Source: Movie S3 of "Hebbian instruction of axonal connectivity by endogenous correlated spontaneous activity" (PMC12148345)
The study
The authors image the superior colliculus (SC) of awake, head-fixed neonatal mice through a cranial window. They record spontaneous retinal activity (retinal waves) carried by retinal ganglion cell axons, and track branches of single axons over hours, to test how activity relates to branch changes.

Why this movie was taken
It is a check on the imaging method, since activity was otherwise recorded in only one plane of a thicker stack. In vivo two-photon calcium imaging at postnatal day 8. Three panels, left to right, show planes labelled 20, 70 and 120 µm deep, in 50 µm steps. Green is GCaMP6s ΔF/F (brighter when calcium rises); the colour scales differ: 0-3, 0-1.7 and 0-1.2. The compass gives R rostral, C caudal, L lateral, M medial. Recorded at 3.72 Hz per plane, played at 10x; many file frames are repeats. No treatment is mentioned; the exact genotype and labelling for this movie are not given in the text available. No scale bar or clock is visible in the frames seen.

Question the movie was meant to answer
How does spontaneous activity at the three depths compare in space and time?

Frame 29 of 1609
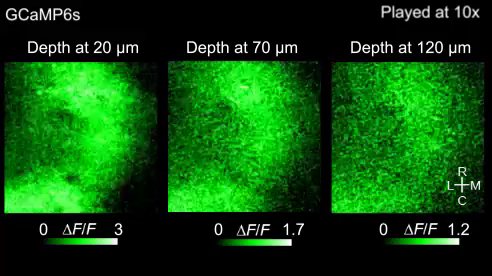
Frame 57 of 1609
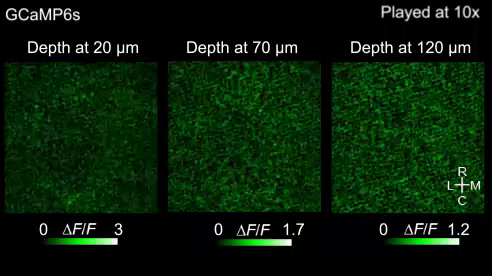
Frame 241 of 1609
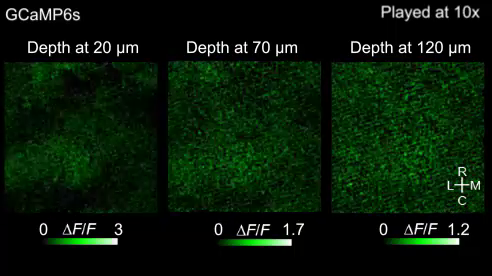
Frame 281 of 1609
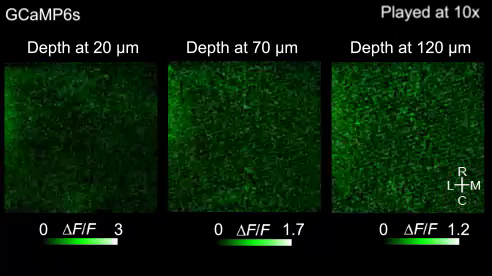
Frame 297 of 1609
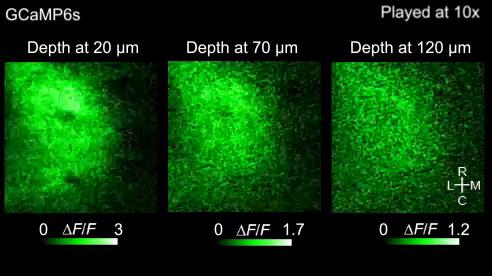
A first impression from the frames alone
Waves keep the same map position and timing at 20, 70 and 120 µm, even as their paths change. Seen: entry site, front, trailing edge and moving peak match across depths in frames 29, 297, 525, 782, 805, 1225, 1241, 1525 and 1563, although the six waves take different paths. A shared path could be a property of the field, but six different paths copied at each depth is stronger evidence. Inference: axons from one retinal locus engage the depth together, so one plane is a fair readout of wave timing and route. Peak ΔF/F falls with depth, and out-of-focus shallow light could add to the match.

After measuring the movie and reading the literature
Retinal waves match at three midbrain depths
In one newborn mouse, six of six waves of spontaneous activity crossed the superior colliculus along nearly the same path and at nearly the same time at three depths 50 µm apart, as the authors themselves report.

Two tests that the full inference needs could not be run here: a measured axial spread of the microscope, and labelling restricted to axons or to one depth. What follows concerns one recording with six waves.

Waves of spontaneous, retina-driven activity sweep the neonatal superior colliculus. In this movie six of six appear at 20, 70 and 120 µm. Local traces correlate at 0.97-0.99 between 20 and 70 µm and 0.94-0.97 between 20 and 120 µm, and the order in which places light up agrees at 0.96-0.996. Each wave resembles itself at another depth more than any other wave, in 12 of 12 comparisons, though narrowly for similar waves. Even the difference in path between similar waves is copied, in six of six pairs tested. The reader's 'six different paths' is overstated: four waves enter laterally and two rostrally. The conclusion survives.

Timing is close but not identical. The fall is later at depth in six of six waves; the rise is mixed in sign at low thresholds. The shifts are below the frame spacing available, and scan order, blur, clipping and compression could produce them. I claim no biological lag.

The cause is less secure. The mouse is Snap25-2A-GCaMP6s, which labels neurons broadly (established knowledge), so axons and collicular neurons are mixed. The movie cannot show that axons alone engage the depth together.

Could the deep planes merely show shallow light? A blurred copy of the 20 µm plane explains most deep variance, which speaks for some contamination. But real data fall below the simulated copy range in 12 of 12 wave-by-depth tests, and 10 of 11 compact bright events leave no signal above chance at other depths; one coincides with signal 50 µm deeper. The copy's rise is too early in 12 of 12, but a simple delay would mend that. Compact events do not bound diffuse light from a broad wave. A pure copy is unlikely; partial contamination remains open.

Neither other movie opened tests depth. The source paper states the result, cites this movie and fig. S1H, and uses it to analyse an 80-µm stack from one plane. I read the fig. S1H legend but could not display the image; Figs 1, 3 and 5 show no depth comparison. In adult mice, columns perpendicular to the collicular surface are already known to share visual location (PMC4396361). The finding is real, expected, and already reported; only the numbers are added.

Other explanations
1. Deep signal is wholly shallow light: about 5%. For: amplitude falls with depth, pattern matches, copy explains most variance. Against: 12/12 copy tests and 10/11 events. Motion-dependent gain or display nonlinearity could cause part of the misfit.
2. Partial shallow light plus real deep activity: about 50%, compatible with the main account; fraction not measurable here.
3. Fixed property of the field: under 2%. Own wave wins 12/12 comparisons and path differences are copied in 6/6 pairs.
4. Whole-brain movement as the source of the waves: under 2%. Bright fronts travel over tens of file frames. Movement does fit the brief dark bands.
5. Real biological delay or slower decay at depth: about 10%. For: fall lag positive 6/6. Against: scan order not found in the text read (could shift planes by up to 180 ms), clipping, compression, blur.

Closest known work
PMC12148345 (source, opened) makes the same claim from the same movie. Left as new: only numbers (rise maps, lags, copy test), no new biology.
PMC4396361 (opened by keyword) is the nearest other paper: in adult mouse, columns perpendicular to the collicular surface respond to the same visual location. Same: superficial depths in register. Differs: adult, evoked responses, electrodes for the depth comparison, no waves.
PMC9445019 (opened by keyword): abstract reports precise axonal mapping in the colliculus; no retinal-wave passage was returned.
PMC7028383 (opened by keyword): two-photon background negligible at the surface and rising beyond about 600 µm in mouse cortex; different tissue and labelling.
PMC10654506 (search abstract only): axonal retinotopy by two-photon imaging.

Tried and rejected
- Pure blurred copy: fails in 12/12 wave-by-depth tests. Adding gain map, delay and decay filter raises R2 only to 0.956 and 0.901, residual above quiet level (0.0203 vs 0.0142; 0.0194 vs 0.0089).
- Fine-structure correlation of 0.43 looked like bleed-through; it fell to 0.064 with vessels and compass masked and waves split. Deep-plane reliability is too low to count this either way.
- Shared 70-120 residual (r=0.627): not used as proof, since model error is shared.
- My earlier rise-lag argument: weakened, because a simple delay could reproduce it.
- Lateral offset: 0.37 of a 6-px block at 120 µm, small.
- Automatic movement flag caught wave flanks.
- File frames not converted to seconds: file rate and repeats unknown.

